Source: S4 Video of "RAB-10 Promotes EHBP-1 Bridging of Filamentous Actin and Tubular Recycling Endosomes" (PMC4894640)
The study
The authors examine what the separate domains of EHBP-1 do in the worm intestine. EHBP-1 has an N-terminal C2-like domain (NT-C2), a central calponin homology (CH) domain and a C-terminal coiled-coil (CC) domain, the last known from earlier work to bind the small GTPase RAB-10. They film recycling endosomes in living worms carrying different versions of the protein.

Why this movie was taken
It is one of a set of five comparing wild type, the ehbp-1(tm2523) deletion mutant, and the mutant expressing different EHBP-1 fragments. Here a young adult mutant expresses the CH-CC fragment, which lacks NT-C2. Green is hTAC-GFP, a recycling cargo (human IL2 receptor alpha-chain) that labels endosomes in the intestinal epithelial cells. Live worms were mounted on agarose with levamisole and imaged by spinning-disk confocal microscopy. Single panel, 1 frame per second for about 3 min; no clock or scale bar is visible in the frames supplied, and the scale is not stated.

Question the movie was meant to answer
What shape are the hTAC-GFP-labelled endosomes in this animal, and how much, if at all, do they move?

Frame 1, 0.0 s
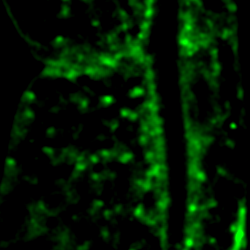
These are intestinal epithelial cells facing each other across the gut lumen, the unlabelled channel running lengthwise between two densely labelled apical zones. A thin hTAC-GFP outline, probably basal membrane, notches inward where a labelled band crosses toward the lumen, most likely at the border between neighbouring cells.

hTAC is taken up from the surface without clathrin and returned through recycling endosomes. In earlier work on wild-type worm intestine, these endosomes include a tubular network that depends on RAB-10 and EHBP-1. EHBP-1 is thought to link endosomes to actin through its CH domain and to RAB-10 through its coiled coil, while C2-like domains often bind membrane lipids. With only CH-CC present, the experiment asks whether the protein can shape and mobilise endosomes without NT-C2.

At this moment the cargo in the cell interior sits mostly in separate rounded or short oval endosomes, some paired, with little sign of long, branching tubules. Near the apical and lateral borders it forms a grainy meshwork too crowded to resolve, so short tubules there remain possible. The elongated bright streak at one basal edge could be membrane cut obliquely. The large unlabelled areas are probably organelles such as gut granules. One frame cannot show whether endosomes move.

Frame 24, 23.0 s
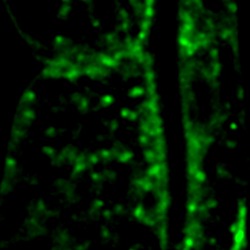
The hTAC-GFP endosomes are essentially holding their positions. Over 23 s the bright rounded and oval ones in the cell interior keep their places and shapes. The close pair near the apical zone neither merges nor separates, and no endosome visibly extends a tubule or makes a long directed run. The apical cargo also keeps its arrangement around an unlabelled space, probably an organelle. Fainter membrane is steady too: a patch near the basal side of the opposite cell, with a thin, faint strand leading from it toward the cell edge, keeps its place and nearly its brightness.

Motor-driven endosomes typically cover micrometres in this time, so these are probably tethered or confined by the crowded cytoplasm. Levamisole paralyses muscle and should not itself stop endosome transport. One possibility is that CH-CC, without NT-C2, cannot couple endosomal membrane to actin productively, but that needs the companion movies. Small, dim or fast carriers could escape detection.

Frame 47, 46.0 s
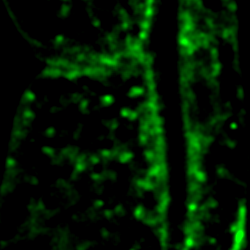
The larger hTAC-GFP endosomes remain parked, now for 46 s. In the cell interior, the close pair, the bright round endosome beside it and the oval one near the apical zone keep their places and outlines, with no fusion, fission or directed run. Staying put this long makes tethering or confinement more likely than a brief pause between motor-driven runs, though it does not identify the tether.

Finer membrane is also lasting. In the opposite cell, the thin strand leading from the basal patch toward the cell edge has kept its course since the start, so it is a standing structure, either a fine tubule or a membrane edge cut by the focal plane. Near the round endosome, faint threads look intermittent in single frames, but the same lines recur in the same places when successive frames are combined. Some fine, stable tubules may therefore link or tether interior endosomes, while most of the readily visible cargo sits in compact, nearly immobile ones.

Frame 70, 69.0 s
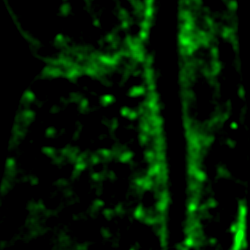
The larger hTAC-GFP endosomes stay parked through 69 s. The close pair and the bright round endosome beside it keep their spacing and outlines, and none sheds a visible carrier. The exception is small: from about 50 s the oval endosome near the apical zone begins to lengthen, by roughly a tenth, without leaving its place. It may be slowly deforming, or an inclined endosome may be coming further into focus.

The finer membrane in the band at the probable cell border also changes gradually. Its outer part dims slightly, and along its inner edge, close to the apical zone, faint short strands reach toward the cell interior and are still there at 69 s. This could be local rearrangement of small tubules and vesicles, or a slight focal shift through a sloping border; no strand can be followed as a growing tubule.

In the opposite cell the basal patch is unchanged, but the strand leading from it is fainter, at about two thirds of its earlier brightness. It keeps its course, which suits a standing membrane leaving the focal plane.

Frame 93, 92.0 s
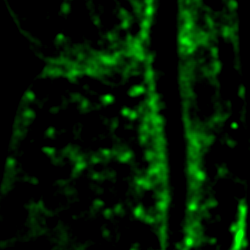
The larger hTAC-GFP endosomes remain parked through 92 s. The close pair neither fuses nor separates, and the round endosome beside it does not travel. The oval one near the apical zone tilts by about 5°, turning its outer end toward the apical zone while staying in place, as a loosely tethered compartment might. Its long axis is also a little longer than in the first 50 s. Tilting and lengthening together could be real turning and stretching, or an inclined endosome slowly coming into focus. Cargo is still held in the same compartments, with no visible long-range delivery.

The best hint of tubular membrane is at the probable cell border. The faint, thin, curved membrane along the band's inner edge, close to the apical zone, holds its brightness and place through this interval. Persistence makes random noise unlikely. It could be a fine recycling tubule or the edge of a membrane sheet; it is not seen growing from an endosome. If it is a tubule, CH-CC without NT-C2 does not abolish tubules altogether, although some could also form independently of EHBP-1.

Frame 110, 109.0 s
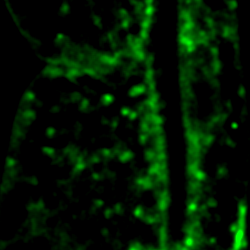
The larger hTAC-GFP endosomes are still parked at 109 s. The close pair stays as two touching units, and the round endosome beside it stays put. The oval one near the apical zone keeps the slight tilt and extra length it has gained, so these are lasting changes rather than flicker. It still has not left its site. Nearly two minutes without a directed run argues for stable confinement of this population.

The curved membrane along the inner edge of the probable cell-border band varies from frame to frame, but its average brightness and course are unchanged, so it looks like standing membrane near the detection limit. In the opposite cell, the basal patch remains while its thin strand falls to under half its starting brightness, probably as membrane leaves focus.

The apparent cargo along the field's edge, spanning both apical zones, is not delivery. It switches on within one frame at 96 s, extends across the unlabelled lumen and coincides with a slight softening of the whole image, so it is an image-processing artefact.

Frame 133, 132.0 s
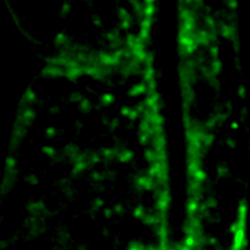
The larger hTAC-GFP endosomes remain confined through 132 s. The close pair stays as two touching units and the round endosome beside it keeps its place. The oval one near the apical zone continues its slow change, tilting a few degrees further and ending about a quarter longer than in the first 50 s. Its outer end now lies slightly nearer the apical zone, but a dim gap still separates them, no tubule grows from it and no carrier detaches. Local stretching or tilt into focus could produce this; transport would have moved the whole endosome.

Finer membrane changes slowly and in one direction. The part of the probable cell-border band next to the apical zone becomes brighter, filling a formerly dim pocket, while the band's brightest patch fades. In the opposite cell, cargo on the rim at one end of the large unlabelled space, probably an organelle, brightens at a new spot closer to the apical zone. Simultaneous gains and losses suggest a slow focal shift through sloping membranes, though local remodelling is possible. Thus the restriction may apply mainly to the larger endosomes.

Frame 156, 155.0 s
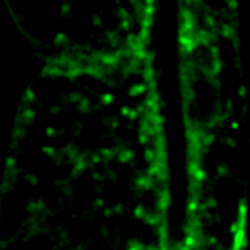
The larger hTAC-GFP endosomes are still confined at 155 s. The close pair stays two units, at most slightly closer together, and the bright round endosome keeps its place. The oval one near the apical zone holds its longer, tilted outline without releasing a carrier, so its lengthening has not become a tubule. Over two and a half minutes no visible compartment has fused, divided or made a directed run, as expected if these endosomes are held by a lasting tether or dense surroundings.

Fine membrane beside them also persists. In the opposite cell, the thin strand from the basal patch toward the cell edge remains faint, at about half its early brightness and on its original course; it is neither growing nor returning. I favour a lasting fine membrane partly out of focus over a short-lived extension. The rim of the unlabelled space there keeps the pattern it had at 132 s. The faint threads beside the round endosome keep their courses without growing. Thin tubules may therefore exist in the CH-CC animal, but the obvious endosomes remain compact and nearly still.

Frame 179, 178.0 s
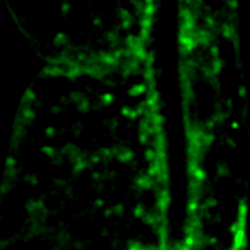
The larger hTAC-GFP endosomes stay confined to the end of this nearly three-minute record. The bright round endosome keeps its place and outline, and the oval one near the apical zone holds its slightly longer, tilted shape. The close pair remains two units. A faint spot between it and the apical zone brightens gradually, and over the last several seconds the gap between spot and pair fills in a little. This could be a small compartment coming into focus, or unresolved membrane linking it to the pair; I would not call it fusion or a new tubule.

The opposite cell's basal strand stays faint and in place, and the arcs along the inner edge of the cell-border band persist, consistent with standing membrane close to the limit of focus.

In this CH-CC animal, then, readily visible cargo sits in compact, almost immobile endosomes, with no convincing long tubular network in the cell interior. That would fit a need for NT-C2, perhaps in attaching EHBP-1 to membrane, but one animal cannot assign the cause. Dim tubules and fast carriers remain possible.

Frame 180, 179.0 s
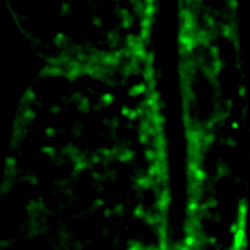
The hTAC-GFP endosomes do not visibly move or change shape in this last second. The bright round endosome and the oval one near the apical zone stay put, and the close pair still shows two units. The faint spot beside the apical zone is as bright as a second ago, and the membrane between it and the pair is no dimmer, so their partial continuity persists; it is still too weak to tell a fine link from blur between neighbours.

The cargo in the probable cell-border band changes grain slightly, but no more than it does between any two successive frames, and its pattern a second apart is hardly more alike than several seconds apart. Detection noise over a nearly fixed arrangement explains this better than small vesicles racing through the band, although dim, sparse carriers could still be missed. The faint thread near the round endosome remains without growing, so a fine tubule there is still possible. The compact, nearly static state of the larger endosomes is the firm result.

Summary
Worm intestinal cells internalise hTAC-GFP and return it to the surface through recycling endosomes. In earlier work, the tubular part of this system needed RAB-10 and EHBP-1, whose CH domain binds F-actin and whose C2-like domain binds lipid [PMC7239482]. Here EHBP-1 lacks NT-C2.

From 0 to 179 s, the two facing epithelial sides kept dense, grainy cargo along the lumen and in a band at a probable cell border. The cell interior held mostly separate rounded or oval endosomes. The close pair, the neighbouring round endosome and the oval one near the apical zone stayed recognisable throughout. The tissue drifted slowly and slightly unevenly, by less than half an endosome's width; beyond that, the endosomes hardly moved. None visibly fused, divided or made a directed run, so they are probably tethered or confined by crowded cytoplasm.

Changes were slow. The oval endosome lengthened by about a quarter and tilted by about 10° from 50 s onward. A basal strand in the opposite cell, present from the start, faded to about half by 109 s and stayed faint. Part of the border band dimmed while the part near the apical zone brightened. Simultaneous gains and losses fit a slow focal shift, though local remodelling is possible. The bright edge that switches on at 96 s is an image-processing artefact.

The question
In this CH-CC animal, the clearly resolved endosomes are compact, round to short oval, sometimes paired, and almost immobile. The 0, 46, 109, 155 and 179 s frames show the same endosomes in nearly the same arrangement, and the frames between them showed no excursions.

In the companion movies, the wild-type animal has a branching tubular network that rearranges over the same time, with transient cargo movements. The deletion mutant has compact, nearly still endosomes like these. The C2-CC animal is similarly still, and the C2-CH animal is mostly so, with a few small moving carriers. CH-CC therefore does not visibly restore the wild-type state, but neither does either other fragment, so the defect is not special to losing NT-C2. Each movie is one animal, with different focal planes and unknown expression levels.

The answer is clear for large interior endosomes, but only partial for the whole recycling system. The apical and border meshworks are too crowded to resolve, persistent faint strands may be fine tubules, and small carriers may move too fast for one frame per second.

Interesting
1. Neighbouring endosomes nearly keep their spacing, and the close pair stays two units. They may be individually tethered or caged, or joined by unresolved membrane; faint threads beside the round endosome recur on the same lines. I am confident of the immobility, not of its cause. Tracking, photobleaching one member of the pair, and perturbing actin or microtubules would separate these.

2. Cargo lies densely along the lumen-facing zones from 0 to 179 s. This could be subapical endosomes holding cargo, apical membrane label, or normal distribution. The enrichment is clear; its identity is not. Apical-membrane, RAB-10, RAB-11 and RME-1 markers, compared with wild type, would test it.

3. The oval endosome slowly lengthens and tilts, its outer end nearing the apical zone, while the round endosome beside it keeps its shape. It may be stretched by a tether, be starting a tubule that never extends, or be an inclined compartment coming into focus. The change of outline is clear; focal shift is the simplest cause. Fast z-stacks with an actin marker would decide.

